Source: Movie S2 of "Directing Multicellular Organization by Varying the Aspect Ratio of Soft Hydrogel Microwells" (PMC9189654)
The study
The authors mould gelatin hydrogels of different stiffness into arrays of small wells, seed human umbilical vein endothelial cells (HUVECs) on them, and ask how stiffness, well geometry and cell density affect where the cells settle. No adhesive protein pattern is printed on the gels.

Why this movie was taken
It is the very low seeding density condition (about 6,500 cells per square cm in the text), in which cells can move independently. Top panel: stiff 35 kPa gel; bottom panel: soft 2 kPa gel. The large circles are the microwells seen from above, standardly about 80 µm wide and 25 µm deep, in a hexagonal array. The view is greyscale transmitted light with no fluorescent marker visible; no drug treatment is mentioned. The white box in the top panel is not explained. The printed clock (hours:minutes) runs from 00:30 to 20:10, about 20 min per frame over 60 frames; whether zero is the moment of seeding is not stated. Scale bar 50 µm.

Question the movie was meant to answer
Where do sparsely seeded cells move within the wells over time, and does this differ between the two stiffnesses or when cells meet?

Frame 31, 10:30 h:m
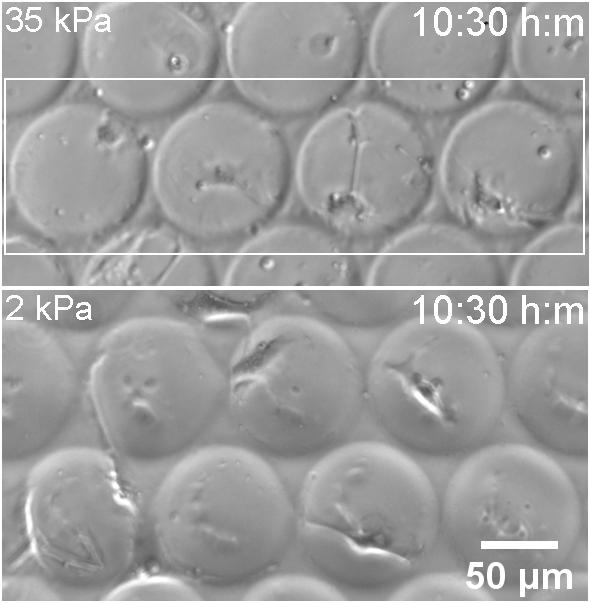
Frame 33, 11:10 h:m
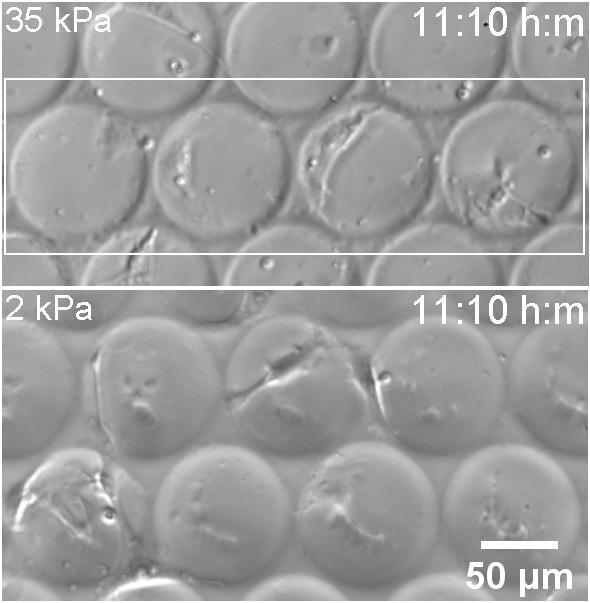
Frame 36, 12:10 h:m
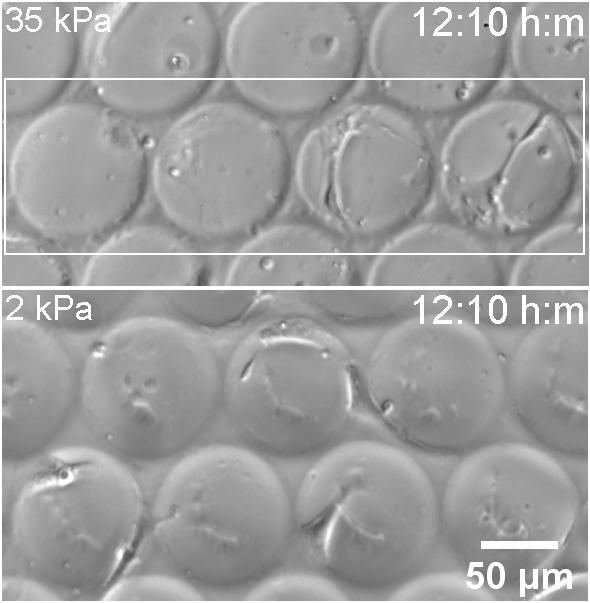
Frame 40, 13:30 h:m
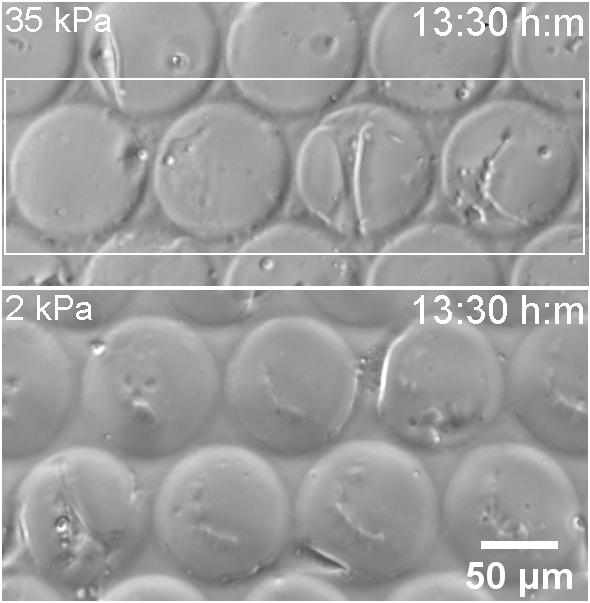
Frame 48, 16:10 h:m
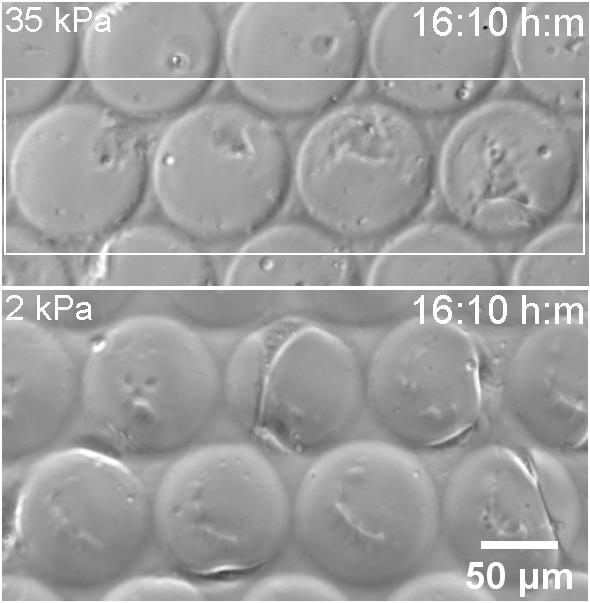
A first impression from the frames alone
Leaving the soft well floor looks nearly one-way: vacated floors are rarely recolonised. Seen: for the first 10 h HUVECs cross soft floors repeatedly. From about 12:30 they move to rims and ridges, and by the last hours the lower-row floors away from the left edge are essentially bare although cells still circulate around them. Re-entries are few and mostly brief: the former ridge cell at 13:10-13:50, the lower second well at 15:30, a probable daughter with its tether at 16:30-17:50, and a cell at the lower wall from 17:10. On 35 kPa the boxed cells cross floors to the end. Inference: this resembles a ratchet, with exit from the concavity easier than return, more than a simple edge preference. A raised ridge is probably mechanically more compliant than the well floor, so this would run against simple durotaxis. Curvature, bridging over the concavity or a change in the cells over time could explain it instead. There is only one field per gel.

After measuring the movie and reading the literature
Cells leave soft pits, but not one-way
On a soft gel, sparse blood-vessel cells gradually leave the bottoms of small pits for the rims, but in the last hours re-entries are as frequent as exits, so this looks like the edge preference the authors already describe and not a one-way exit.

What could not be tested comes first. Cells could not be followed individually, so rates here are per well floor, from five occupied soft wells in one field, and no adhesion or contact marker shows the cause.

The emptying is real. Soft-floor activity falls about nine-fold over 20 h while rims and ridges gain, and floors on the stiff gel stay populated. The image is stable, a never-occupied soft well scores zero, and a background subtraction that invented cells was discarded.

The one-way claim is not borne out. In the last third I count four exits and four re-entries, or three and three with one-frame flickers removed. Three of five wells are re-entered after frame 30; the upper fourth well then stays occupied to the end. Two lower wells do remain nearly bare. Constant rates would leave at least three wells with such long bare runs in 59% of simulated movies, so bare wells alone prove nothing.

Two measurements go the other way. Re-entry per bare floor fell from 4/24 to 4/97 well-frames, a drop reached in 2.3% of constant-rate simulations, and the low late occupancy is reached in 5.1%. Re-entry may therefore become rarer with time, though this rests on eight events.

The better-populated Movie 1 helps. Its 24 soft wells empty by about 8.5 h and then plateau with 18 exits against 20 entries; its 30 stiff wells stay occupied. Exit rate rises with time there, but the fall in entries is not significant. Balanced traffic around a low floor occupancy is a steady state with an edge preference, and a preference already means that exit is easier than return.

The source paper describes this: cells reach the edge by 8-10 h, with small floor adhesions easing exit and larger edge adhesions stabilising position. Fig 2 shows a flat stiffness signal across the well, against simple durotaxis, though it does not measure the ridge as a structure. Transition rates were not found.

One residue remains. The paper says lone low-density cells stay central until contact at 13 h, with confined tracks and DR<1. Here one cell sits on the rim by 01:50-03:50 with no contact visible even at high contrast. A second candidate had a close neighbour and is set aside. One cell with possibly unseen thin contacts does not overturn the paper. Curvature work in other cells reports other preferences. Overall: real emptying, already explained; one-way exit not supported.

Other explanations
1) True ratchet (edge nearly absorbing), about 5%. For: L2 and L3 (2 of 5) stay bare after leaving; re-entry rate falls. Against: 3 of 5 wells re-entered after frame 30; 20 late entries in Movie 1.
2) Rates that change with time (contacts and density rising by division, cell or gel ageing), about 50% as an addition to the main account. For: simulation p=0.023 and 0.051, exits rising in Movie 1, divisions on ridges. Against: 8 flicker-free entries only; no significant entry fall in Movie 1. Adding fresh cells to aged wells would separate the causes; not possible here.
3) Stiffness gradient (durotaxis or its reverse), about 5%. Fig 2C,D shows flat Brillouin shift across the well; ridge compliance as a structure is untested.
4) Bridging over the concavity: seen (U4 04:50, 06:50; U3 16:50-17:50; L4 16:10-16:50); it may aid exit and adds false floor scores.
5) Artefact: <5%; empty well U2 and the stiff panels oppose it.

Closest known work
PMC9189654 (opened; source) is nearest: same gels, same floor-to-edge shift, same adhesion-based retention idea. Left as new: only floor-level exit and re-entry counts, and one clear lone cell at the rim early. PMC5323878 (opened, passages): stem cells move faster on concave surfaces but spread evenly; it cites cells that 'actively migrate out of concave pits'; larger wells (250-750 µm), another polymer. PMC6162274 (opened, passages): curvotaxis, the opposite preference (concave valleys) on shallow sinusoids. Abstract only: PMC3798417 (true rectified migration on asymmetric stiffness teeth, absent here); PMC12392504 (two-state hopping on micropatterns, the kind of analysis needed).

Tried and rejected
Median-frame subtraction: false positives in empty wells. Low threshold in Movie 1: nearly all floors always 'occupied'. Naive Fisher test on entries (p=0.008): frames not independent and flickers included; replaced by the flicker-free simulation. L3's exit at 09:10-09:30 as a contact-free case: downgraded, since L2's cell lies close at frame 27. Per-cell tracking: not done, identities unsafe.

